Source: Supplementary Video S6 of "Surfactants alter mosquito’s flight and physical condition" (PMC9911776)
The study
The authors test whether water-based solutions of surfactants (compounds that lower surface tension) interact with the water-repellent, scale- and cilia-covered surface of Aedes albopictus mosquitoes, and whether they affect the animals' behaviour and condition.

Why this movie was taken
It is one of a pair comparing two concentrations of the surfactant DOSS (sodium dioctyl sulfosuccinate); this one is 20 mM and the companion is 3 mM. A single mosquito, seen from the side against a white background and held on a thin support, receives a small amount of solution on the thorax. The methods for this assay give 130 nL from a microliter syringe, with mosquitoes anaesthetised on ice beforehand. Single panel, ordinary colour imaging, no dye or fluorescent marker mentioned for this movie. Recorded at 30 frames per second; many frames in the file are repeats. No clock or scale bar is printed, and the exact moment of application is not stated.

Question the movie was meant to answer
How does the applied solution behave on the mosquito's surface, and over what time?

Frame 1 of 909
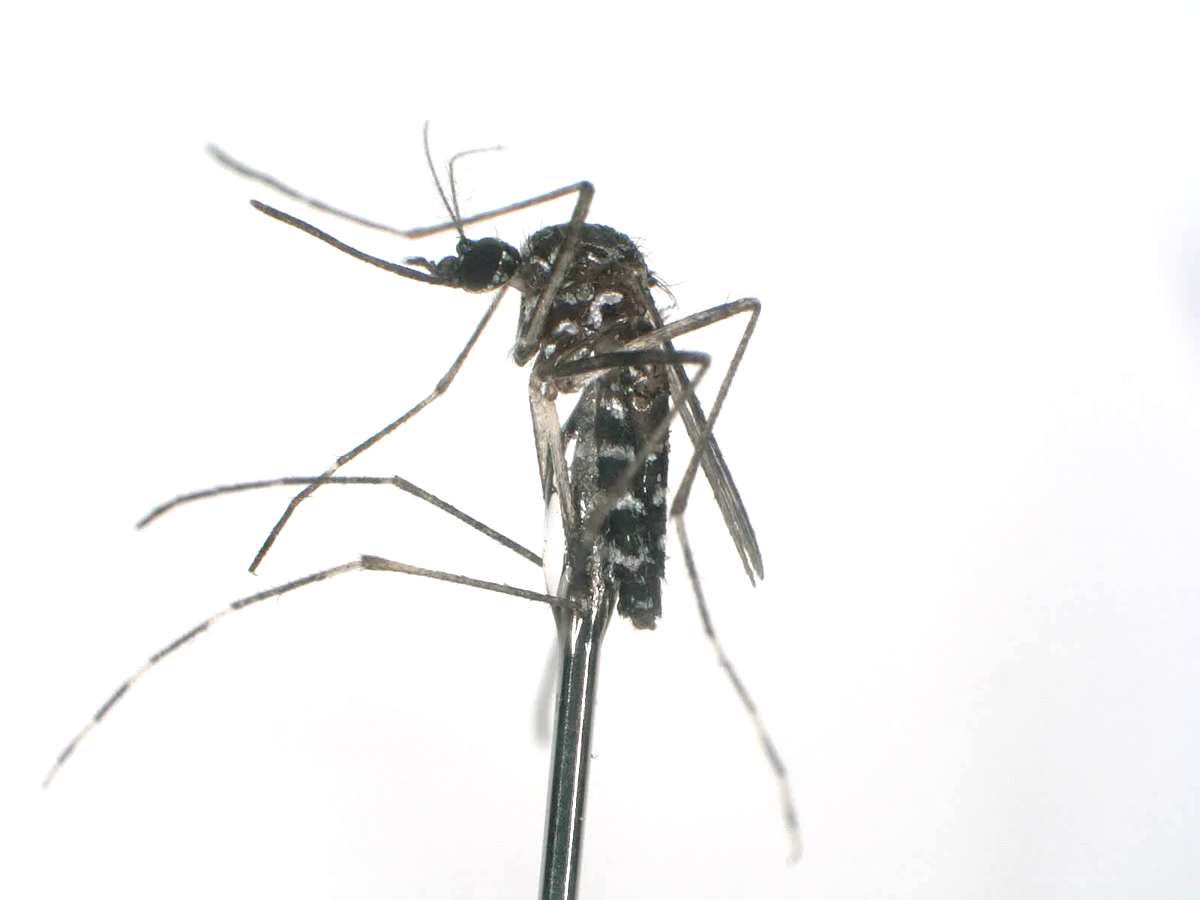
The mosquito is still dry: no drop or liquid film is visible on its thorax, so this frame serves as the untreated baseline. The sparsely haired antennae and short palps beside the long proboscis indicate a female *Aedes albopictus*. White scale patches on the side of the thorax, pale abdominal bands and banded tarsi remain crisp, and the bristles along the back of the thorax stand apart, as expected when no liquid is matting them together.

That covering is the barrier under test. In mosquitoes generally, waxy cuticle carries ridged scales and fine hairs that hold air beneath them, so plain water touches little of the surface, beads and rolls off. The same covering helps protect the spiracles, the valved openings on the sides of the thorax and abdomen that supply air to the tracheae. DOSS lowers surface tension and adsorbs to waxy surfaces, so a solution may displace the trapped air and spread between the scales. At 20 mM it should be well above its micelle-forming concentration, leaving a reserve of surfactant to coat newly wetted cuticle.

The animal is held near the abdomen with its legs extended and its wings at rest, folded back behind the abdomen and seen almost edge-on; chilling probably accounts for its passivity, though one frame cannot establish immobility.

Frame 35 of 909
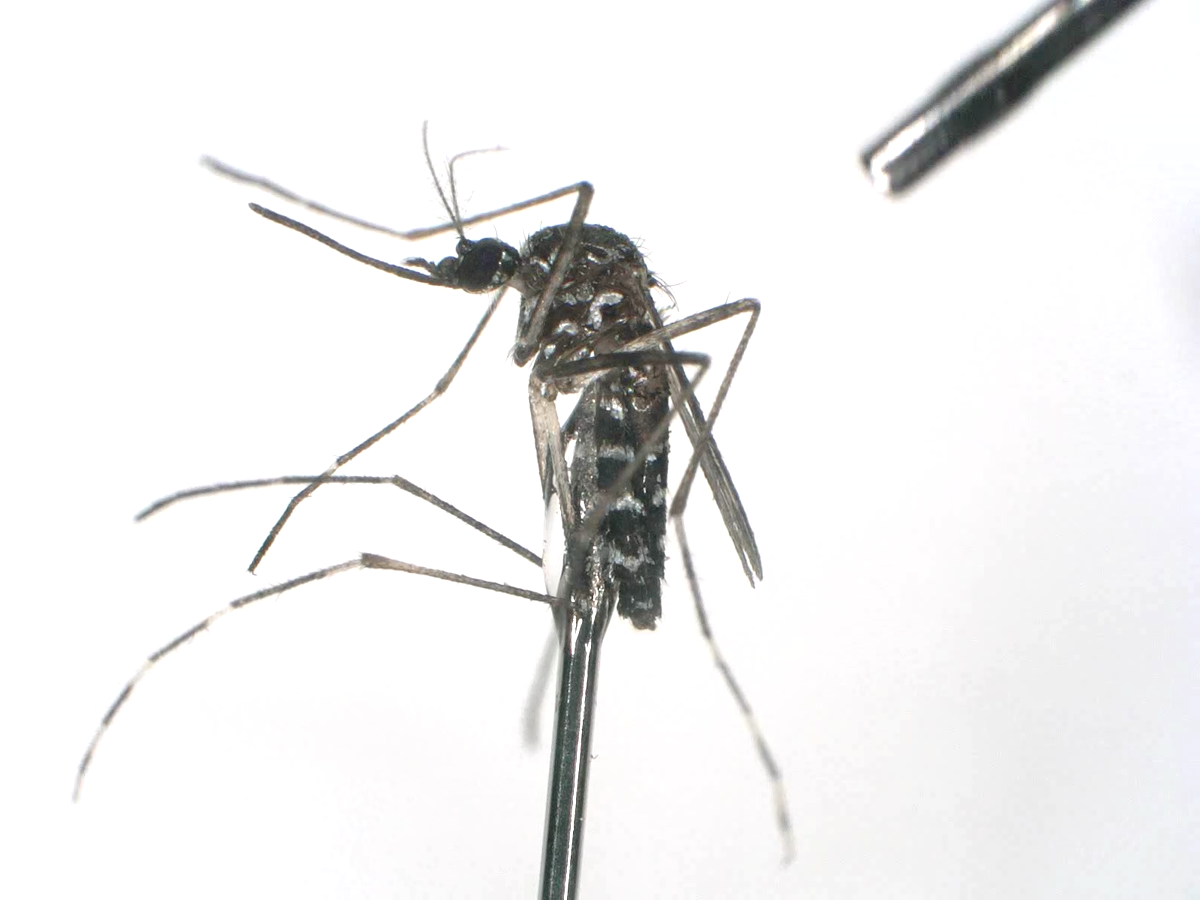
The mosquito's water-repellent covering is still untouched about 1.1 s into the movie. The syringe needle has come in behind and above the back of the thorax but has not reached it, and no liquid is visible on the animal. The thoracic bristles remain separate and the scale patches unchanged, so the scales and hairs presumably still hold their air layer.

The head, thorax and upper leg joints keep their posture as the needle arrives, with no visible escape or kicking response. The legs are not completely still, though: the tarsus of one banded hind leg swings slightly back and forth, then curls a little more toward the body, and other leg tips shift by smaller amounts. The swaying begins before the needle appears, so it need not be a reaction to it. Air currents could move these long, thin tarsi passively, while weak muscle activity through the tarsal tendon, as chilling wears off, is also possible. Any later leg movement should be judged against this pre-application motion.

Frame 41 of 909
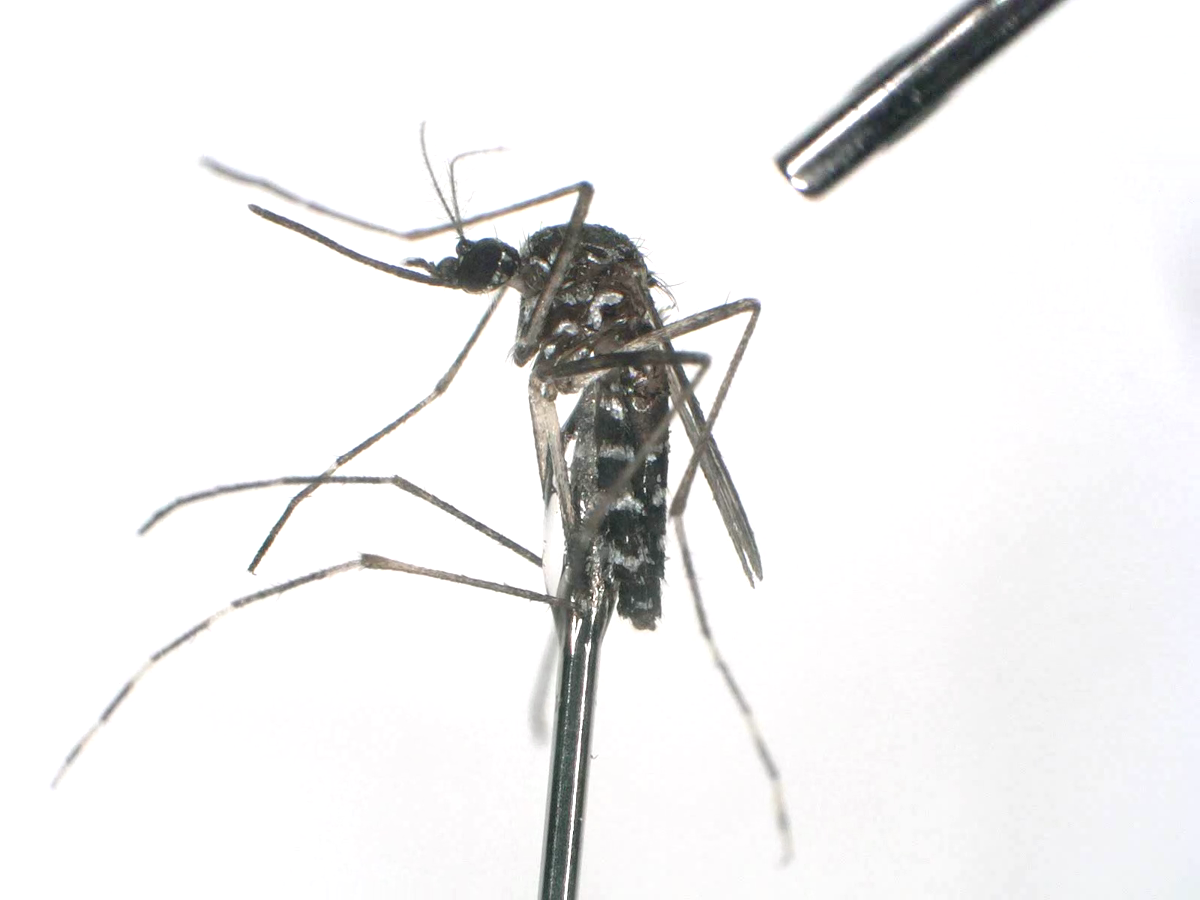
The mosquito's surface remains dry and its air-holding covering intact. Over these 0.2 s the needle dips to about the level of the raised hind-leg joint, comes close behind the thorax, then lifts away again without visibly touching the animal or leaving liquid on it. The thoracic bristles still stand apart and the scale patches are unchanged, so wetting has not yet begun.

The banded hind tarsus that had been curling inward now swings steadily outward by a small amount, while a neighbouring leg tip dips slightly and the blurred leg behind the support shifts a little. The head, antennae, thorax and upper leg joints hold still, so a coordinated escape response is not evident. This reversal, confined to the long, flexible tarsi, fits passive swaying, perhaps in air stirred by the needle, but weak recovering muscle activity remains possible. It adds to the pre-application baseline of leg motion.

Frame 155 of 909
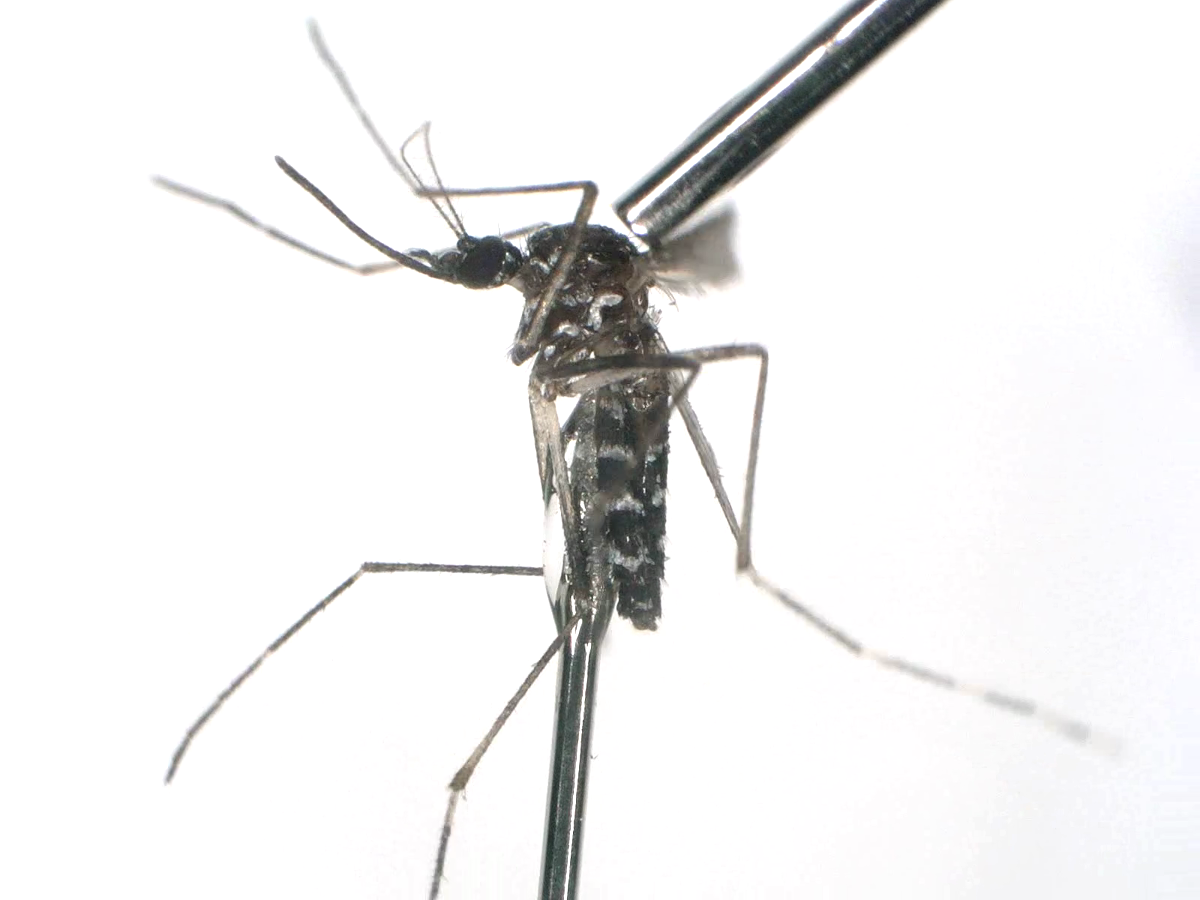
The mosquito has switched from quiet to strongly active as the needle reaches the back of its thorax. It stayed still through about 4.5 s, even while the needle withdrew and returned; within the next 0.6 s several legs swung to new positions, one banded hind tarsus was thrown out behind the body, and the proboscis lifted. A grey fan-shaped blur at the wing base is probably a beating wing, implying that the flight muscles inside the thorax are working. Chilling therefore no longer suppresses movement, so the earlier passivity was not deep anaesthesia.

Movement follows the first contact, at about 4.7 s, by roughly 0.2 s. Touch-sensitive thoracic bristles could trigger such a startle or flight response in that time, so mechanical contact is a sufficient explanation; wetting may contribute, but a DOSS effect cannot be separated from it.

A little solution may have begun to transfer at the contact: the silvery scale marks at the rear of the dorsum fade in the last frames, as when liquid replaces light-scattering air between scales. The side of the thorax is still dry, because its white patches are as bright as at baseline, and no beaded drop is visible.

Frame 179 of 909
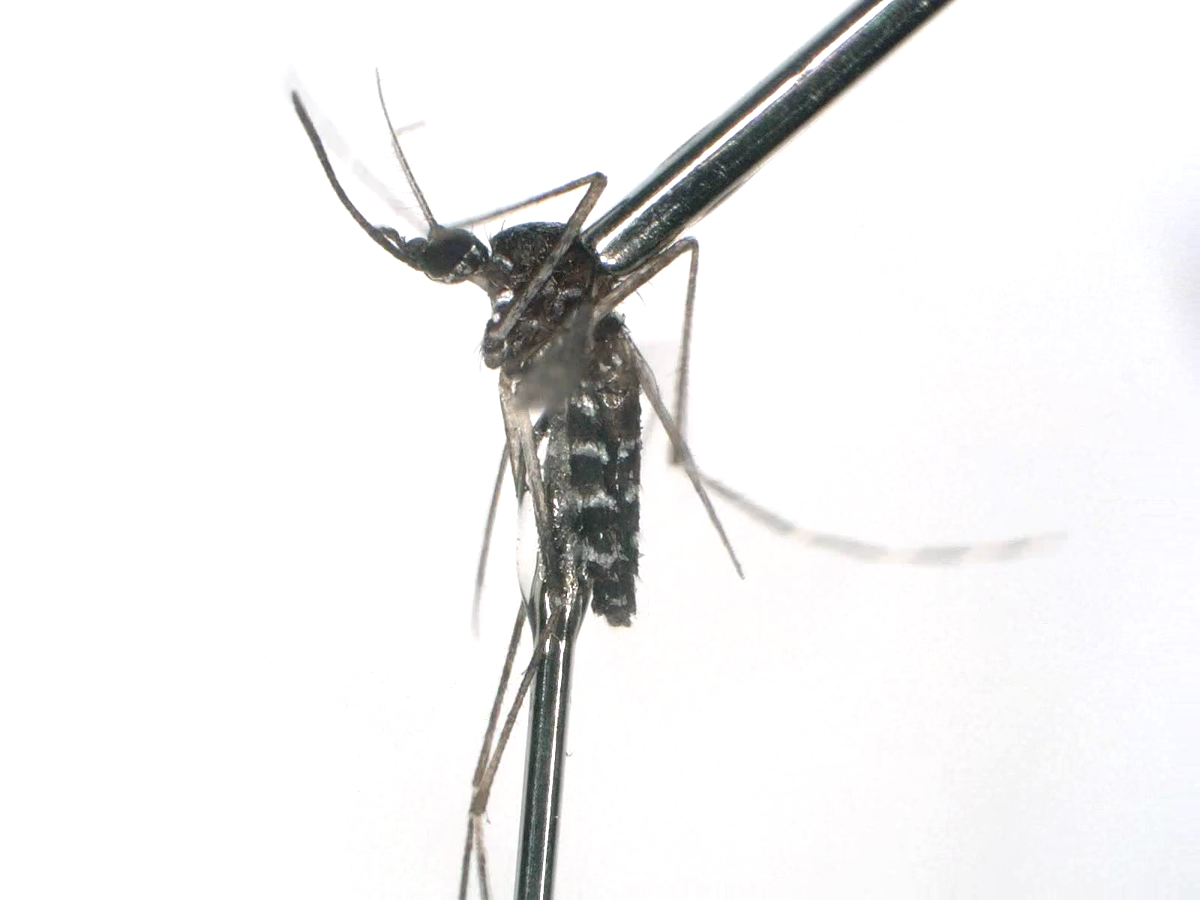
The mosquito answers renewed needle contact with a second, stronger burst of escape-like movement, and solution now wets the side of its thorax within a few tenths of a second. The first flutter had stopped within about 0.1 s of the needle lifting, and the wing lay back along the body. The needle returned to the back of the thorax by about 5.5 s; roughly 0.1 s later the wing was blurring again, and by 5.8 s hind legs had been flung up past the needle before dropping back. Activity that pauses and restarts with contact fits touch-sensitive bristles driving flight and leg motor circuits, though wetting could add to the stimulus.

While the needle was away, the rear of the dorsum stayed dark and had lost its silvery marks, which fits a first small transfer, but the white patches on the side were intact through 5.5 s. During the second bout those patches dull within about 0.4 s, spreading from the contact: the rear ones go first, while the patch near the neck still shines. No bead appears, so the liquid probably runs straight into the scale layer, displacing its air, although wing and legs partly hide the flank. The needle may also be pushing the animal, since body and support shift together.

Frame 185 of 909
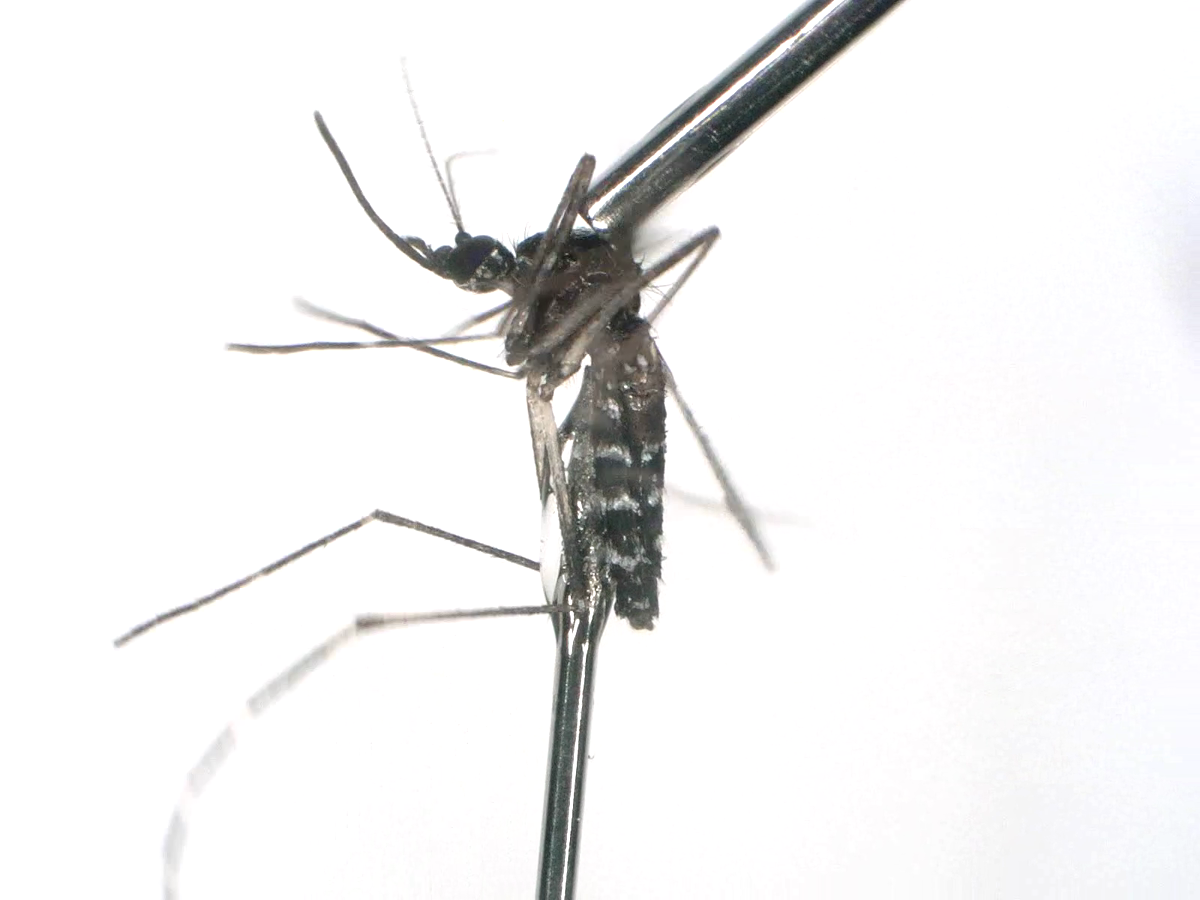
The mosquito keeps up its defensive leg movements while solution is probably spreading over its thorax as a thin film. One leg flexed over the thorax reaches up past the needle, then folds back against its tip. Two other legs come to point forward beneath the head, and the pair hanging along the support is suddenly flung outward. Several legs acting together suggests thoracic motor circuits responding to touch, as in kicking or grooming.

Some of the last swing may be passive: the body and support jump one way as the needle shifts the other, as if released from pressure, which supports the earlier idea that the needle was pushing the animal.

The side of the thorax is dark brown with shiny seams, and its white patches are much less distinct, as expected if liquid fills the air gaps that make scales scatter light. No bead is visible. Wetting looks incomplete, since some rear bristles still stand apart and the abdominal bands stay white. Moving legs still hide the contact site.

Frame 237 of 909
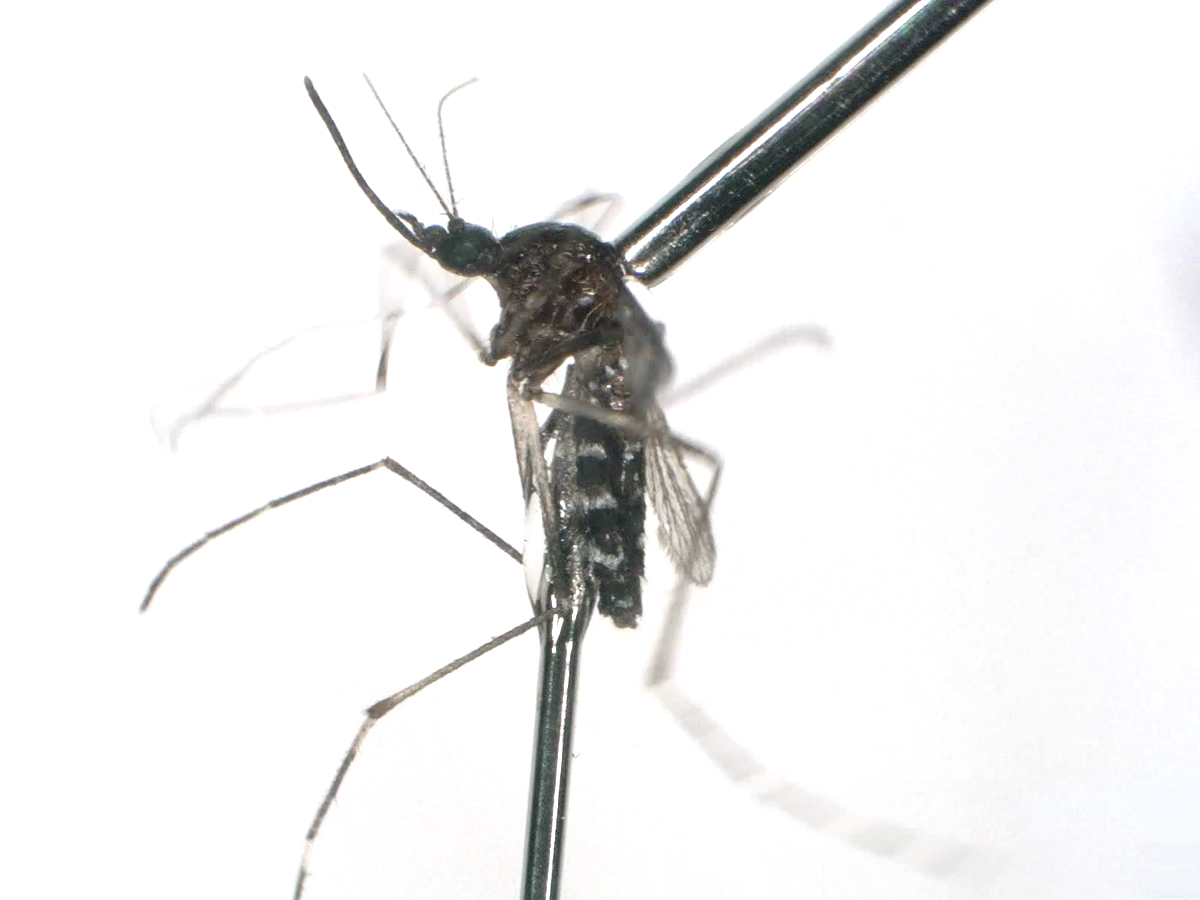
The solution now changes the mosquito beyond its flank, reaching a wing and then the head. By 6.3 s the near wing, which had been beating, hangs as a short, dark wedge lying against a near-side leg, with that leg's tarsus projecting past its tip. Surface tension probably binds the wet membrane to the leg. The pair swings up together at 6.7 s, and again from 7.7 s wing and tarsus move as one. Foreshortening probably adds to the wedge's shortness. The far wing remains flat, veined and free, and still flicks at about 6.9 s.

The flank is uniformly reddish-brown and glossy, and as the needle lifts at about 6.5 s a thin neck joins its tip to the dorsum, probably liquid. No bead stays behind, as low surface tension would allow. The film probably crosses the thoracic spiracle region, but entry into the tracheae cannot be seen. Between about 7.3 and 7.7 s the eye turns from matt black to a coloured sheen and the white scales behind it fade, so the film has probably crept over the head or been wiped there by the forelegs, which sweep past it in this interval. The abdominal bands stay white.

The legs hold nearly the same pose around the needle's lift, then sweep against it within 0.3 s of its return, again favouring touch-driven defence.

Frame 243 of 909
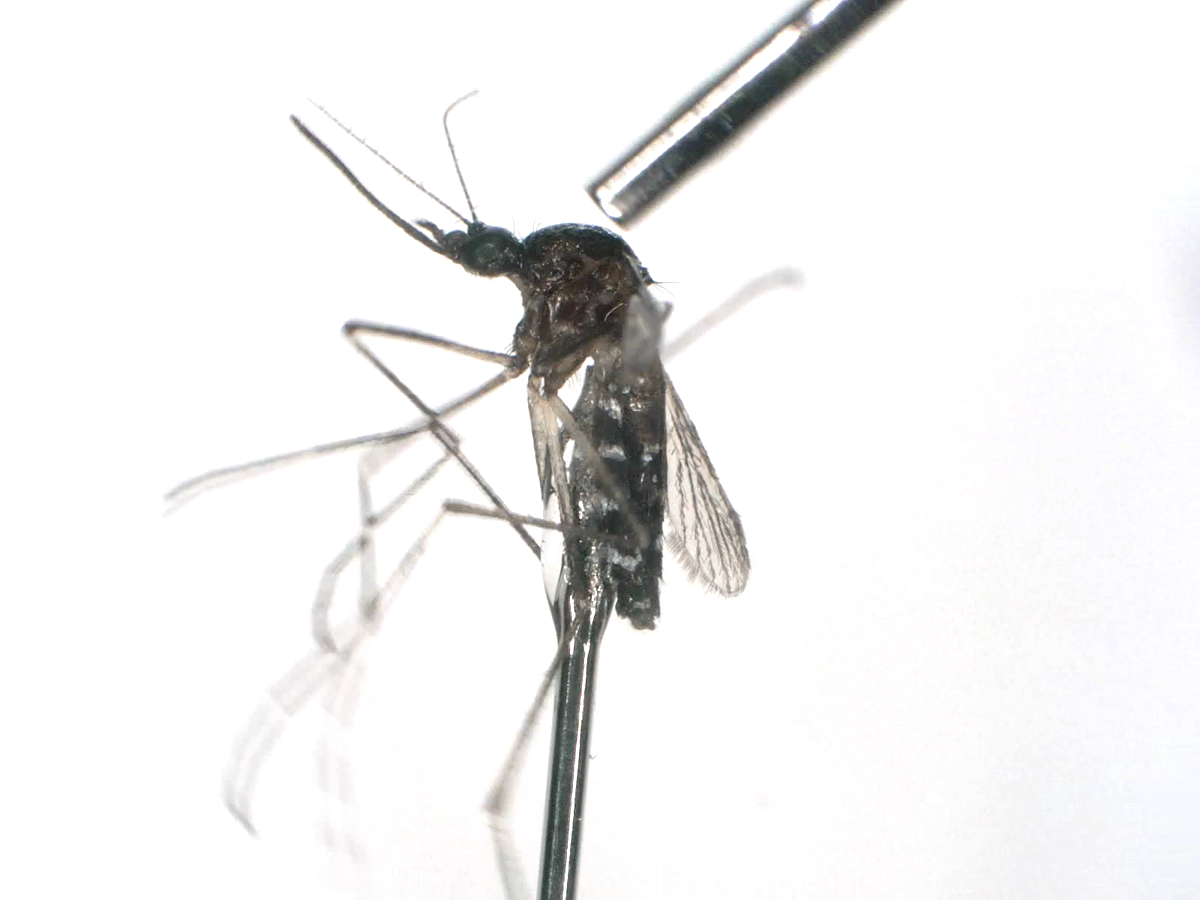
The mosquito's wetted thorax holds its liquid as a film after the needle parts from it. At about 8.0 s the tip slides up off the back of the thorax and lifts clear within 0.1 s, leaving no bead, while the flank stays reddish-brown and glossy. Surfactant adsorption probably keeps liquid between the scales. Some bristles at the rear of the thorax draw to a dark point, perhaps pulled together by capillary forces, although fine bristles along its top still stand apart. The abdominal bands persist, so wetting has not visibly reached there; the head is sharp again and still lacks its white marks while the eye keeps its sheen, which supports forward spread of the film.

A leg rises over the thorax toward the needle, then the raised legs drop as contact ends and sweep in front of the body. Their continued blur shows that movement outlasts touch, at least briefly, so persistent motor activity or irritation from wetting is possible. The two wings now differ: the far one lies spread behind the abdomen with its veins distinct, while the near one is a dark wedge still held against the near-side leg. No flight beat is evident. The body's small shift toward the withdrawing needle is probably passive recoil.

